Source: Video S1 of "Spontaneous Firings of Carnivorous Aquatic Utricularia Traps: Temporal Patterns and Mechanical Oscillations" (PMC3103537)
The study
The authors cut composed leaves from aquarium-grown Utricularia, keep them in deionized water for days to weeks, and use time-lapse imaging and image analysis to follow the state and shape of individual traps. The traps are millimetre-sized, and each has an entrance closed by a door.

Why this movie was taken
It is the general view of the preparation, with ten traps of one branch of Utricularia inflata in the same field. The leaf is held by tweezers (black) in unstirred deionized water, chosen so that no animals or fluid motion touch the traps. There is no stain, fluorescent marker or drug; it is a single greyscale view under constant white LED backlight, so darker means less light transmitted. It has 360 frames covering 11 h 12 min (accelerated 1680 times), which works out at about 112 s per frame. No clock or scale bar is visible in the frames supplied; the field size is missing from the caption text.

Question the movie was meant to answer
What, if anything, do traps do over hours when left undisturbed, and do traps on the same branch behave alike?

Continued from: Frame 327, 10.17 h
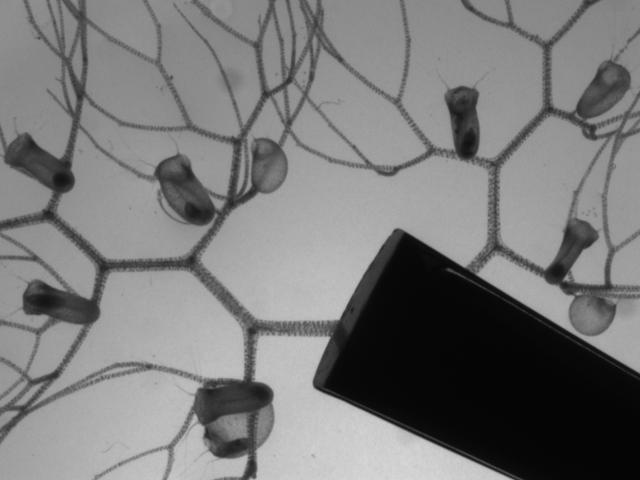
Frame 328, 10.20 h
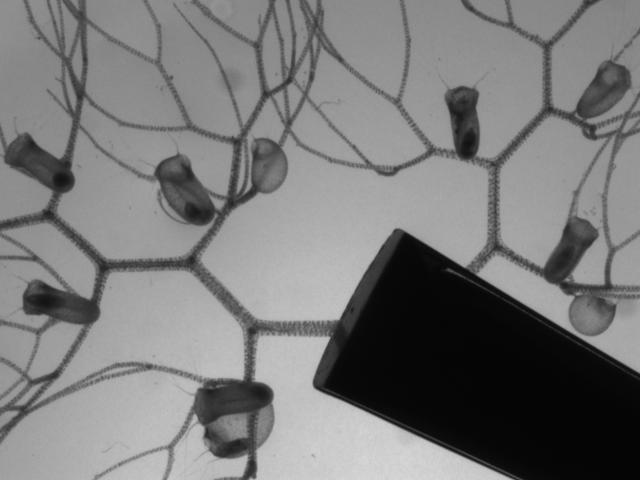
The edge-on trap beside the tweezers on the right half has probably fired a sixth time, about 1.9 h after its fifth release, so its long hold was a delay and not a failure of the cycle. Within one frame its deep waist gives way to a broad, nearly parallel-sided body, and the contents packed in the rear spread into a diffuse mid-body oval, as in each earlier release. The door probably buckled open and the stored wall energy drew water in.

The last three intervals, about 1.6, 1.7 and 1.9 h, now lengthen. Where suction creeps toward a plateau close to the door's buckling point, a slightly weaker pump, more leakage or a stiffer door could delay firing considerably. The rhythm is therefore approximate, and chance may help set its end. No prey is visible, and the specks stay clustered near the mouth.

The mouth-up trap stays slim, the upper right trap keeps its crease and the left traps hold their shapes, so this release again stays local.

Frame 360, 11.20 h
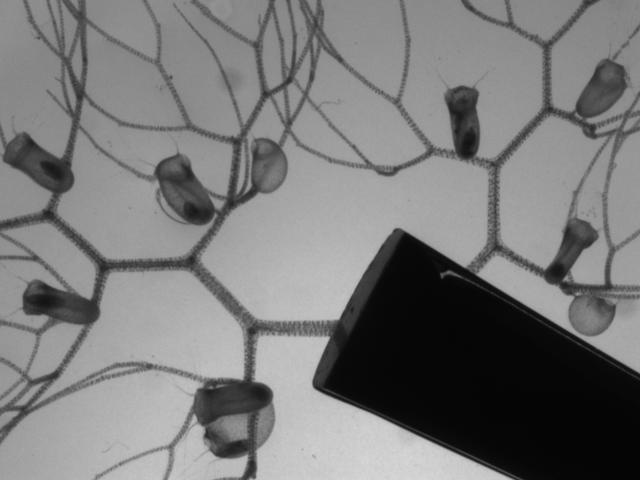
The edge-on trap beside the tweezers on the right half is reloading after its sixth release, so its door has resealed and its glands still pump. Its body narrows mainly between 10.36 and 10.70 h, then levels off with its contents packed at the rear. The refill has its usual pace despite the longer preceding interval.

The upper left trap holds its slim shape until the last frame, then is broad with a mid-body oval at 11.20 h, its seventh firing, 2.6 h after its sixth. Its interval has more than doubled, and its one-frame widening has fallen from about a fifth of body width to a tenth. The upper right trap loses its crease at 11.11 h, about five minutes earlier, its sixth release. These two sit on opposite halves and the traps between them hold still, so the near-coincidence is probably chance.

The face-on trap beside the upper fork on the left half remains in its released shape, 3 h after firing. The mouth-up trap keeps widening slightly and gradually, and the edge-on trap below the fork has never jumped. Undisturbed traps thus fire repeatedly, but at very different rates, and some stop.

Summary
Each Utricularia trap is a suction pump with its own cycle. Wall glands, known from other work, probably remove water from the sealed lumen, so the walls draw in and store elastic energy. The door then opens, the walls spring out and water enters within one frame. The edge-on trap beside the tweezers on the right half fired at about 1.78, 3.49, 5.05, 6.61, 8.27 and 10.20 h. After each release it narrowed strongly within 30 to 50 minutes, then held nearly constant width. The upper left trap fired seven times, at 0.25, 1.40, 2.65, 4.24, 6.24, 8.64 and 11.20 h, and the upper right trap six times. The mouth-up trap fired at 1.65, 3.15 and 4.68 h, then stopped. Face-on traps showed firing as a sudden drawing-in of the rim: six times beside the upper fork, four times beside the tweezers and once below the leaf fork. Three edge-on traps never jumped: the lower left one, the one near the upper fork and the one below the leaf fork. Loose contents packed rearward during reset and spread forward at release.

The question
The movie answers this largely. Undisturbed traps do not simply hold: seven of ten release, six of them repeatedly, with about 33 firings in 11 h. Regular intervals of 1.6 to 1.9 h without visible prey favour spontaneous firing, which other work attributes to suction bringing the door near buckling, where tiny disturbances suffice (PMC4717191). Millisecond inflow and brief contacts still fall between frames, and a flexible object, perhaps a small animal, moves at the upper right trap's mouth for long periods; that trap also fires when its mouth is clear. Traps on one branch do not behave alike: intervals range from half an hour to over 8 h. Near-coincident firings, such as those at 5.05 h, are no more common than chance would give.

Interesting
1. Intervals lengthen from 1.15 to 2.6 h in the upper left trap, 1.7 to 2.2 h in the upper right and 1.9 to 2.6 h in the face-on trap beside the tweezers. That face-on trap still refills at its original pace, so a slower pump is not the obvious cause there; leakage or a stiffer door might be. I am confident of the slowing, not its cause. Measuring lumen pressure over days, with respiration inhibitors in some traps, would separate these.

2. The face-on trap beside the upper fork fires at 8.14 h, starts to recover for minutes, then stays in its released shape until 11.20 h, although it had reset after every earlier firing. Its door may not have resealed, or its pump may have failed. Confidence is moderate, since its thickness is hidden. Dye in the water would enter the lumen if the door leaks.

3. The edge-on trap below the leaf fork widens by over 40% between 0.00 and 11.20 h without a jump, and the mouth-up trap widens slightly in the last two hours. Both may be losing suction slowly, though turning of the leaf could mimic this. Confidence is low. A second camera angle, followed by touching the trigger hairs, would show whether they are still loaded.

